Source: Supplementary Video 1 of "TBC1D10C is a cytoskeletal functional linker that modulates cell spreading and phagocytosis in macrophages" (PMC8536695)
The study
TBC1D10C is a GAP protein that inactivates small GTPases such as Rab35. The authors compare bone marrow-derived macrophages (BMDMs) from wild-type and TBC1D10C knockout mice, and RAW 264.7 macrophages overexpressing the protein, to test its part in cell shape, spreading and phagocytosis.

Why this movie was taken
It belongs to the live imaging of BMDM spreading dynamics. The file does not state the genotype; it is probably a knockout cell, but a wild-type cell cannot be excluded. The single panel is greyscale and looks like transmitted light; no fluorescent marker is described for these cells. BMDMs were filmed on glass at 37 °C with a 40x objective in one plane, one image every 2 s for 30 min. Many frames in this file are repeats, so the time per frame is uncertain, and no clock is shown. A label names filopodia, and a black arrowhead points to some at the cell edge. Scale bar 50 µm.

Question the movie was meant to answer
How do the cell outline and the filopodia of a living macrophage behave over time?

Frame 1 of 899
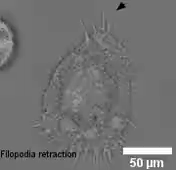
This is a living macrophage grown from mouse bone marrow and spreading on glass. Its outline reflects a balance between actin polymerisation pushing the membrane out, myosin contraction and membrane tension pulling it in, and adhesions holding it down. In other cells, filopodia are bundles of parallel actin that grow at their tips and shorten when retrograde flow and disassembly outpace growth; macrophages use them to probe and capture targets. Active Rab35 supports protrusion by recycling membrane and helping to bring Cdc42 and Rac to the surface. TBC1D10C switches Rab35 off, so its loss would be expected to favour protrusion, though this cell's genotype is not stated.

The cell is already well spread: its thin body barely differs in contrast from the glass, whereas the neighbour is rounded and thick-edged. By the scale bar it spans over 100 µm, very large for a BMDM, so absolute sizes need caution. Filopodia cluster at its two opposite ends, the longest near the arrowhead, while one flank is smoother, suggesting that protrusion is locally organised. Small granules inside are probably endosomes and lysosomes; the larger pale areas could be the nucleus, vacuoles or thicker parts of the cell, which one heavily compressed frame cannot separate. The label announces filopodia retraction, but one frame cannot show whether these filopodia are growing, stable or shortening.

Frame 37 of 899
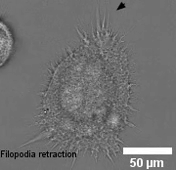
The macrophage is holding its spread shape while individual filopodia rearrange, so protrusion and retraction probably balance around the edge. The body outline hardly moves, and filopodia near the arrowhead shift in spacing and angle but still reach about as far out, with no net retraction yet. Such swivelling could come from actin flow and membrane movement at their bases, with shafts only loosely attached to the glass.

The apparent burst of short filopodia and surface texture is mostly the video recovering detail after heavy compression, not new actin assembly. It corrects my earlier note: the "smoother" flank also bears short filopodia, so protrusion is less confined to the two ends. A tapered, broad-based process at one corner, clear by frame 19, persists to frame 37. It may be a filopodial bundle or a retraction fibre held by a distal adhesion; its formation cannot be timed here. The round pale area inside could be the nucleus rather than a vacuole.

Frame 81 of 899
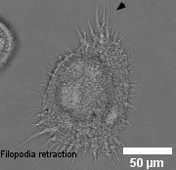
The macrophage is drawing in some of the thin membrane between its filopodia while the longest shafts extend, so the edge and the filopodia are controlled separately. Below the arrowhead, the webbing between the central shafts moves back by a few micrometres between frames 37 and about 61, and the two tallest shafts lengthen over the same frames until they pass out of the field. Tip assembly therefore probably contributes to their longer free length, along with the retreating base. By frame 81 a thick fold gathers between those shafts and partly refills the gap. The tapered corner process has narrowed from a wedge to a slender, curved strand with nearly the same reach, which favours a retraction fibre or anchored filopodium over a growing one. The upper flank on the neighbour's side now has a sharper, smoother rim, perhaps a thickening edge, although a slight focus change could add to this.

Myosin contraction and retrograde actin flow probably exceed protrusion between the shafts, while actin assembly wins at some tips. One short process on the opposite lower flank thickens and shortens steadily from about frame 59, leaving a stub by 81, so this is retraction of a single process. The overall footprint is barely smaller, so this is local remodelling rather than collapse.

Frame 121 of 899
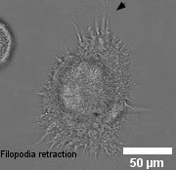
The macrophage is now remodelling its protrusions one by one, retracting some and extending others, rather than pulling in its whole edge. The corner process shortens stepwise toward the body, most clearly after frame 101. A fixed anchor would hold its tip, so its distal adhesion has probably released, or it is an actin-cored filopodium shortening by retrograde flow and disassembly. My retraction-fibre reading is therefore weaker.

Meanwhile, the neighbour-facing flank lengthens its short filopodia, and a new lateral spike persists from about frame 108. Between frames 114 and 121, a much longer, tapered process appears on the opposite flank. It could be fast protrusion, or an existing process swinging into focus. The filopodia near the arrowhead still reach far out, so this cluster shows no net retraction.

The flank's sharp rim, stable through frame 114, breaks up into ruffled texture at 121 as the central body becomes more distinct. The edge may be refolding, but a focus shift could contribute, so it is no longer good evidence of thickening.

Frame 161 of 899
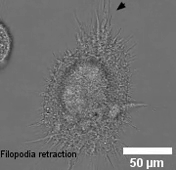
The macrophage keeps its footprint while individual filopodia turn over, so actin assembly and retraction still roughly balance across the cell. On the neighbour-facing flank, the lateral spike disappears by about frame 141. Longer filopodia gradually emerge beside the arrowhead cluster, and others appear along the lower flanks. Tip assembly probably outpaces retrograde flow locally at these sites.

Within the arrowhead cluster, shafts converge into fewer, thicker tapered bundles. Filopodia in other cells can merge sideways as their bases drift in the actin network, which may be happening here. Fewer shafts now reach far out, but some may have left the focal plane, so this is only weak evidence of retraction.

The long process on the opposite flank persists and swings, so it is a lasting protrusion, though its origin remains unclear. The corner process swivels and reaches out again, so its earlier shortening was not a committed withdrawal. The pale patch near the long process becomes more compact; it could be a vacuole or a thicker cell region changing shape.

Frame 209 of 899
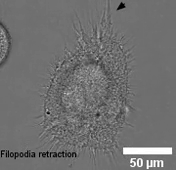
The macrophage is now withdrawing its longest protrusions away from the arrowhead, one after another, while its body stays spread. The long process on the opposite flank bends into a curve by frame 169, fades by 177 and leaves only a stub from 185 onward. Such bending suggests a flexible shaft with little attachment to the glass. It probably retracted, though lifting out of focus could hide part of it. The pale patch at its base disappears over the same period, so I now favour a raised membrane fold or thickening linked to the process over a vacuole.

The corner process shortens more gradually, from about frame 185 to 209, leaving several short filopodia. A lower process persists until 201, then is nearly lost by 209 except for a small distal spot, perhaps membrane left on its adhesion. Retrograde flow and adhesion release probably now outpace tip assembly at these sites.

The arrowhead cluster narrows to about one far-reaching bundle, while filopodia on its neighbour-facing side remain long and become more numerous, so retraction is still local.

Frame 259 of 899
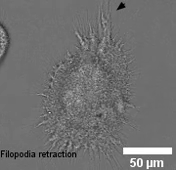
The macrophage keeps replacing filopodia around a stable footprint, and the losses I described last time are not leading to collapse. The lower flank still bears long filopodia, and by frame 259 several reach out obliquely on the side away from the neighbour, so tip assembly probably still matches or exceeds retrograde flow there. A lateral spike on the neighbour-facing flank is visible at frames 251 and 259.

The arrowhead bundle stays a tall, far-reaching strand through frame 225, and by 233 to 241 it can be seen to consist of at least two parallel shafts joined by membrane, which broadens by 251 to 259. My earlier "narrowing" was therefore not lasting retraction. One neighbouring shaft buckles into an S shape near its base at 233 and is straighter at 241, as expected of a flexible bundle compressed for a moment. The shafts may be separating, but the change around frame 251 coincides with altered contrast in the neighbour's rim and a flank granule, so a focus shift probably contributes to this and to the thicker-looking filopodial bases.

On the opposite flank, the pale patch re-emerges by frame 242, and a longer process appears at 251 but is shorter at 259. That weakly supports a recurring membrane fold associated with protrusion, although the patch outlasts the process's full extension.

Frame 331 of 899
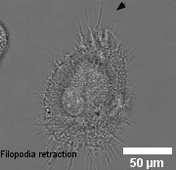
The macrophage now withdraws the main protrusion at the arrowhead, the first convincing net retraction there. By frame 283 two thick shafts stand side by side, joined near their ends by a crossbar of membrane, and this crossbar is already travelling toward the cell. It descends through 295 and lets go of one shaft by 297. The other, on the side away from the neighbour, shortens into a beaded stump by about 307, losing roughly 20 µm by the scale bar in about 25 frames. Retrograde flow probably reels it in after its distal adhesion releases, with excess membrane gathering at the base.

Its partner behaves differently. It kinks into a zigzag near its base from 303 to 315, as if the incoming material pushed on a shaft still held at its far end, which lies outside the field. By 331 its base has folded into the cell and the remaining length is thin and straight again, so it was shortened at the base rather than lost. In other cells, twisting of the actin core can also buckle filopodia (PMC8960877).

The loss is selective: neighbouring filopodia persist, long filopodia still fan out from the lower edge, and the body stays spread. Global contraction is therefore unlikely.

The pale internal area now has a smooth, round boundary and several bright spots inside it. Mouse nuclei carry dense chromocentres, including those of macrophage lines (PMC5957525), so this strengthens the nucleus reading, although a focus shift helps reveal it.

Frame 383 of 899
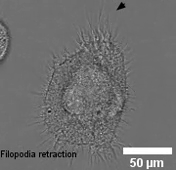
The macrophage finishes reeling in the arrowhead protrusion and replaces it with a fan of finer filopodia on a margin set closer to the body. The folded stubs spread into several thick ridges by frame 340, draw back by 357, and give way to many thin shafts by 374 to 383. Retrograde flow probably absorbed the slack membrane while tip assembly resumed or surviving bundles separated. The far-reaching shaft persists but looks fainter from 374, consistent with a continuing distal anchor.

The neighbour-facing margin straightens from about 357, with a smooth, dark rim between spiky corners by 383. In other spread cells, tension makes such edges between adhesions; that fits here, though a focus shift sharpens the rim. On the lower flank away from the neighbour, the oblique process fades after 366, probably by retraction. The body otherwise stays spread.

The pale round area loses part of its separate boundary as the focus changes and blends into a larger central domain, but bright spots persist inside it at 345 and 383. A nucleus remains the best reading, without a stain to prove it.

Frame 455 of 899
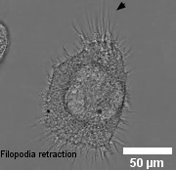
The macrophage rebuilds a long, straight fan at the arrowhead from a margin that now holds its position. The ridges left from the collapse flatten by frame 395, two shafts thicken at their bases around 419 to 437, and by 443 to 455 several nearly parallel shafts reach far out. Because the margin beneath them hardly moves, their added length comes mainly from their outer ends, so tip assembly probably outpaces retrograde flow again. Bright thickenings nevertheless keep travelling inward along the shafts, as expected if rearward flow continues while the tips advance. The earlier retraction there was therefore one phase of turnover rather than a lasting loss.

On the neighbour-facing flank, a slender process is present from about frame 391, broadens and branches as it lengthens to 413 to 431, shortens from about 439, becomes a crumpled stub by 447 and is gone by 455 to 461. It is probably a short-lived protrusion that failed to adhere stably, although drift out of focus could contribute.

Inside, the pale patch near the opposite flank looks ring-like at frame 395 and then fades, so a vacuole again competes with my membrane-fold reading. The round pale area regains its boundary by 443, which fits a nucleus, but sharper focus could reveal it.

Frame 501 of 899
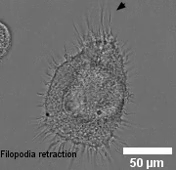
The macrophage is smoothing its neighbour-facing edge into a continuous curve while its filopodia remain outside. The angular corner there softens gradually and sits slightly closer to the body by frame 501, while the flank below it changes from ragged to smooth and bows slightly outward. Adhesion at the corner has probably weakened, letting cortical tension and internal pressure round the edge; the straight, adhesion-held margin I described earlier was temporary. A focus shift may sharpen the rim, but would not explain its new shape.

Along the lower edge, membrane draws in slightly between filopodia, so their longer free shafts reflect partly base retraction and probably some tip growth. The arrowhead fan keeps its reach through frame 501: the central shaft still runs past the edge of the field and its neighbours stand about as far out as at 493, so assembly and rearward flow stay roughly balanced there.

A small bright inclusion inside looks ring-like around frame 470, then fades, consistent with a vesicle moving or leaving focus. The pale area's boundary partly doubles by 501, so a nucleus and overlapping vacuole or fold remain possible.

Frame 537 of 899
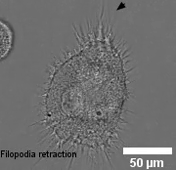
The macrophage is again collapsing its arrowhead fan into one dominant strand, the second round of loss there. The shaft nearest the arrowhead thickens into a short curved process by 513 to 515 and is mostly gone by 525; the shafts on the neighbour's side lose reach more slowly, to 537. The central process becomes a broad-based cone from about 507, tapering into a thin, slightly bent, far-reaching strand by 537. The margin beneath the fan holds its position, drawing in only slightly at the corner away from the neighbour, so the lost length comes from the outer ends. Retrograde flow probably outpaces tip assembly in the other filopodia, while a distal anchor holds this one; merging of neighbours into a bundle or membrane carried inward along the shaft could thicken its base.

The neighbour-facing edge continues to round up, nearly losing its shoulder below the fan, which supports tension smoothing the outline. Along the lower edge, membrane gathers into thicker filopodial bases while long shafts persist, so the withdrawal is still uneven.

The pale area regains a nearly closed boundary at frame 531 in the same place, which modestly favours a nucleus, although focus alters its visibility.

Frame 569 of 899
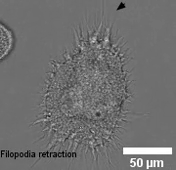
The macrophage is opening its single arrowhead strand back into a fan, so the second collapse there was also a passing phase. The central cone shortens and tilts by frame 553, a second thick base stands beside it, and by 564 to 569 several thin shafts reach out again while the far-reaching strand persists and looks straighter. A distal anchor probably keeps that strand taut while tip assembly resumes nearby or bundled shafts separate.

The neighbour-facing flank loses its smooth rim from about frame 548 and becomes ragged, with a spiky corner again. The flank granule changes contrast and the round pale boundary fades over the same frames, so a focus shift contributes. The rounding I attributed to tension was therefore overstated or short-lived.

Lower filopodia gain thicker bases, and a tapered process on the lower neighbour-facing side thickens gradually. On the opposite flank, a long, faint lateral process appears only at 569, too abruptly to separate growth from swinging into focus. The overall footprint is unchanged.

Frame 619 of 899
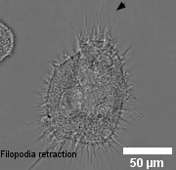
The macrophage keeps its arrowhead fan out while clearing the thick membrane at its base, so this is renewed filopodial extension rather than a third collapse. The two thick bases flatten gradually from about frame 586 into a narrow, nearly straight margin, and several thin, parallel shafts still reach far out at 619. Membrane probably drains back into the cell while tip assembly and distal anchorage maintain the shafts.

The neighbour-facing edge straightens again between two spiky corners, clearly from frame 602, as it did around 383. The recurring shape supports tension pulling membrane taut between adhesions, although the darker flank granule and returning round internal boundary show that focus sharpens the rim.

Below it, the tapered process loses its thick shaft by about 602, probably by retraction, while a long oblique strand farther down becomes more distinct. The opposite lateral process is faint and broken up to about 601, then lies in focus from 603, bends by 607 and is sharply kinked at 611 to 619. A shaft swinging into focus and then slackening or folding fits this better than repeated rapid growth. The body stays spread.

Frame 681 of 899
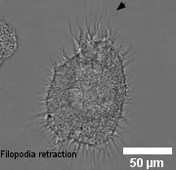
The macrophage loses its longest lower strand while keeping its body spread and its arrowhead fan extended, so withdrawal again removes single protrusions. The oblique strand on the lower neighbour-facing side is straight at frame 619, curves at 640 to 650, fades by 660 and is gone by 671. Bending before loss suggests a slackening shaft whose distal anchor released before retrograde flow reeled it in, although it may partly have lifted out of focus. The kinked process on the opposite flank also disappears, by about 640.

In the arrowhead fan, a thick tapered base forms by 640, then gives way to several tapered shafts by 681. Membrane probably gathers and redistributes as bundles merge and separate. The straight neighbour-facing edge persists between its corners, where filopodia lengthen slightly, which strengthens the adhesion-and-tension explanation.

The neighbour shifts slightly closer and loses its bright smooth rim by 681, perhaps by changing shape, though focus contributes. The round internal boundary nearly closes at 640, then leaves only an arc, so its identity stays unresolved.

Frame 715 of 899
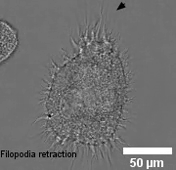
The macrophage is pulling in the thick process at the neighbour-facing corner of its arrowhead fan while the rest of the fan stays out, so retraction is again confined to one protrusion. This process is a long, tapered cone through about frame 698, then loses reach and leaves a short thick base by 715. Retrograde flow probably outpaces tip assembly there, with membrane collecting at the base. Among its neighbours, one far-reaching shaft gains a thicker lower part from 709 to 715, perhaps as bundles merge or membrane slides along it.

The straight edge beside the fan keeps its shape, with only a slight inward shift at its lower corner, consistent with lasting adhesions. Next to the flank granule, a curved process stands out at 715 where straighter filopodia stood before; it may be slackening, but no retraction is visible yet.

The neighbour's bright rim returns from 704 as the internal arc fades, so focus probably contributes to both. The rim's earlier loss is therefore weak evidence that the neighbour changed shape.

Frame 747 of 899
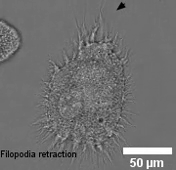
The macrophage rebuilds the neighbour-facing corner of its arrowhead fan while membrane gathers on another protrusion, so retraction and extension still alternate. Several thin shafts again reach well out at that corner by frame 747, so its earlier retraction was short-lived. Beside them, a slender process gradually becomes a thick, curved cone from about 726. Bundles probably merge or membrane collects on a slackening shaft, though its reach changes little. The far-reaching shaft next to it stays out but is slightly kinked, consistent with a lasting anchor under less tension.

The curved process on the lower flank straightens by 720 and then stands among several shafts, so I was wrong to suspect the start of retraction.

Inside, a small inclusion darkens as the flank granule fades, which suggests a focus change rather than vesicle maturation. The same change probably reveals the rounded area's boundary and bright spots, modestly favouring a nucleus. The neighbour's edge advances slightly and gradually toward the cell, probably by spreading or moving, without contact.

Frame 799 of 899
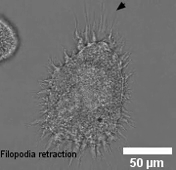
The macrophage dismantles the thick cone in its arrowhead fan and ends with a wider set of thin, straight, far-reaching shafts, another cycle of gathering and re-extension. The cone is tall and irregular at frames 755 to 764, shortens by 773 and is largely gone by 790. Its membrane probably drained back into the cell while tip assembly or bundle separation supplied the finer shafts.

The margin beneath changes from a flat-topped cap with a shelf into a narrow, smooth dome by 799, but the middle of the cap does not recede. The shelf that clears is at the shoulder away from the neighbour, where thin membrane breaks up from about 777 and is drawn in, exposing a little more of the shafts there. Local adhesions probably weakened under cortical tension. The neighbour-facing shoulder keeps thick filopodial bases in place.

Lower filopodia keep thick bases while fewer reach far out, although focus could hide thin tips. Filopodia lengthen slightly on the neighbour-facing flank.

The neighbour's edge draws back by about 3 µm from about 773, so its approach halts for now, but it still lies closer than at frame 619. The round internal boundary comes and goes with focus, leaving its identity unresolved.

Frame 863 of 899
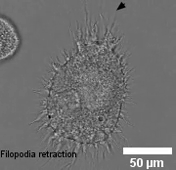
The macrophage begins another round of withdrawal in its arrowhead fan, after first keeping the fan extended. The thin shafts still reach far out above the smooth dome through about frame 842. Their bases then thicken, a small loop forms at the corner away from the neighbour by 852, and by 863 that corner holds crumpled membrane while several central shafts are shorter and kinked or curled. As in the first collapse, this suggests that shafts lose tension as distal adhesions release, and retrograde flow gathers excess membrane at their bases. At least one long shaft persists, so the loss is uneven. The dome also gives way to a broader, ragged cap.

Along the lower edge, membrane forms a smooth arc between filopodia from about 831, probably pulled taut between adhesions, while long strands remain outside. The body stays spread.

At 863 the flank granule darkens, the inclusion becomes ring-like and the internal boundary sharpens together, so focus has shifted and some shaft tips may be hidden; the curling itself is harder to explain that way.

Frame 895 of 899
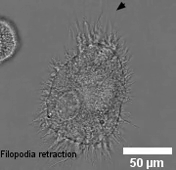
The macrophage smooths its crumpled arrowhead cap into a dome and then starts gathering membrane there again, so the latest withdrawal remodels the fan rather than ending it. The collapsed membrane at the corner away from the neighbour clears by about frame 879, as the margin recedes a little behind a taut rim, probably by draining back into the cell. A curled central shaft shrinks to a bead over the same frames and is absorbed at its base by 885. From 889, new thick ridges build up at that same far corner, so the dome is already interrupted by 895.

One central shaft becomes a thick cone with a bright tip and loses about 3 µm of reach steadily from 885 to 895. Retrograde flow probably outpaces its tip assembly, with membrane bunching at the end, while thinner shafts and one bent, far-reaching strand stay out.

The neighbour-facing edge straightens by 879 as its notch fills, consistent with tension between adhesions. On the opposite lower flank, a lateral filopodium becomes longer and clearer from 890.

The round internal boundary is nearly closed by 879, in its usual place around mottled contents like the chromocentres of mouse nuclei, which makes a nucleus the most likely reading, though unproven without a stain.

Overall, this cell repeatedly retracts and rebuilds filopodia while staying spread; without a compared genotype, that cannot be assigned to TBC1D10C.

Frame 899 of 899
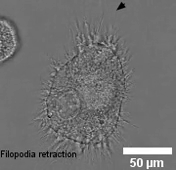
The macrophage ends the movie still spread and still fringed with filopodia, with little change over these last few frames. The cone with the bright tip in the arrowhead fan keeps drawing in slowly, by about 1 µm, so retrograde flow probably still outpaces its tip assembly. The thick ridges at the corner away from the neighbour remain. The bent strand beside the cone straightens by frame 899 without clearly reaching further. Renewed tension between the cell and a distal anchor would explain this, although the shaft may simply have swung.

The long strand beyond the lower edge fades through frame 896 and is nearly lost by 899. It may be retracting, but the inclusion inside the cell also loses its ring-like look, so a small focus shift is at least as likely. The lower margin stays smooth and taut between filopodial bases, consistent with tension between adhesions. The round boundary stays closed around its mottled contents, which still favours a nucleus.

The "retraction" in the label therefore describes individual filopodia, not withdrawal of the cell.

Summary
This macrophage stays spread on glass while its filopodia turn over individually. In other cells, filopodia lengthen when actin assembly at their tips outpaces retrograde flow and shorten when flow wins; adhesions and membrane tension shape the edge between them. Here, thickenings along the shafts travel inward at both ends of the cell throughout the movie, during rebuilding as well as collapse, so filopodia are renewed against a steady rearward flow. Separate processes on the flanks are lost by 81 and by 185 to 209. The arrowhead fan is reeled in from about frame 283, is down to folded stubs by 331, then rebuilds by 443 to 455. It narrows to one dominant strand by 537, reopens by 569, gathers and clears thick cones between about 640 and 799, and partly withdraws again from 852 to 895. The textured footprint, short filopodia included, shrinks by about a tenth, nearly all before frame 370, and then holds. At 2 s per frame, which fits 899 frames in the stated 30 min, the first collapse falls near 9 to 11 min and the last after 28 min.

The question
The movie answers this partly. The outline is stable overall but locally active: edges smooth, straighten and become ragged. The margin beneath the arrowhead fan steps back by about 4 µm with the first collapse; its middle then holds until about 860, while its corner away from the neighbour keeps drawing in. Filopodia extend, bend, thicken at their bases, retract and reappear, with neighbours behaving independently. Frames 283 to 331 show retraction best, and 374 to 455 show rebuilding; loss of the lower strand at 640 to 671 supports single-filopodium withdrawal. Inward movement is about 0.1 µm per second near the arrowhead and slower at the lower end, similar to flow in other cells' filopodia (0.15 ± 0.13 µm per second, PMC8960877). This is rough, because repeated frames and the scale bar leave speed uncertain. Lifetimes cannot be measured, since long tips leave the field and the single focal plane. A second cell from the paper, also of unstated genotype, draws in more of its spread edge. Neither can show what TBC1D10C does.

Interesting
1. Several long filopodia bend or kink. Two then disappear (frames 161 to 185 and 640 to 671), but one at the arrowhead kinks at 303 to 315 and is straight again by 331, shortened at its base. Slackening after a distal adhesion releases may explain the first two, and compression or a twisting actin core the last. I am fairly sure of the bending, but unsure of the cause. Imaging labelled actin and an adhesion protein in three dimensions, with traction measurements, would help.

2. The arrowhead region repeatedly gathers membrane into thick cones, clears it and extends a fan again. It may be a lasting protrusive site that stores and reuses membrane. The recurrence is clear; the mechanism is a guess. Membrane and Cdc42 or Rab35 reporters could test it.

3. Smooth straight or curved edges recur between spiky corners (frames 383, 619, 715, 899). Tension between adhesions could explain them, as in other cells whose edges form arcs between adhesive sites (PMC8391736). I am moderately sure, since focus sharpens the rims. Adhesion imaging plus myosin inhibition or laser cutting would test this.

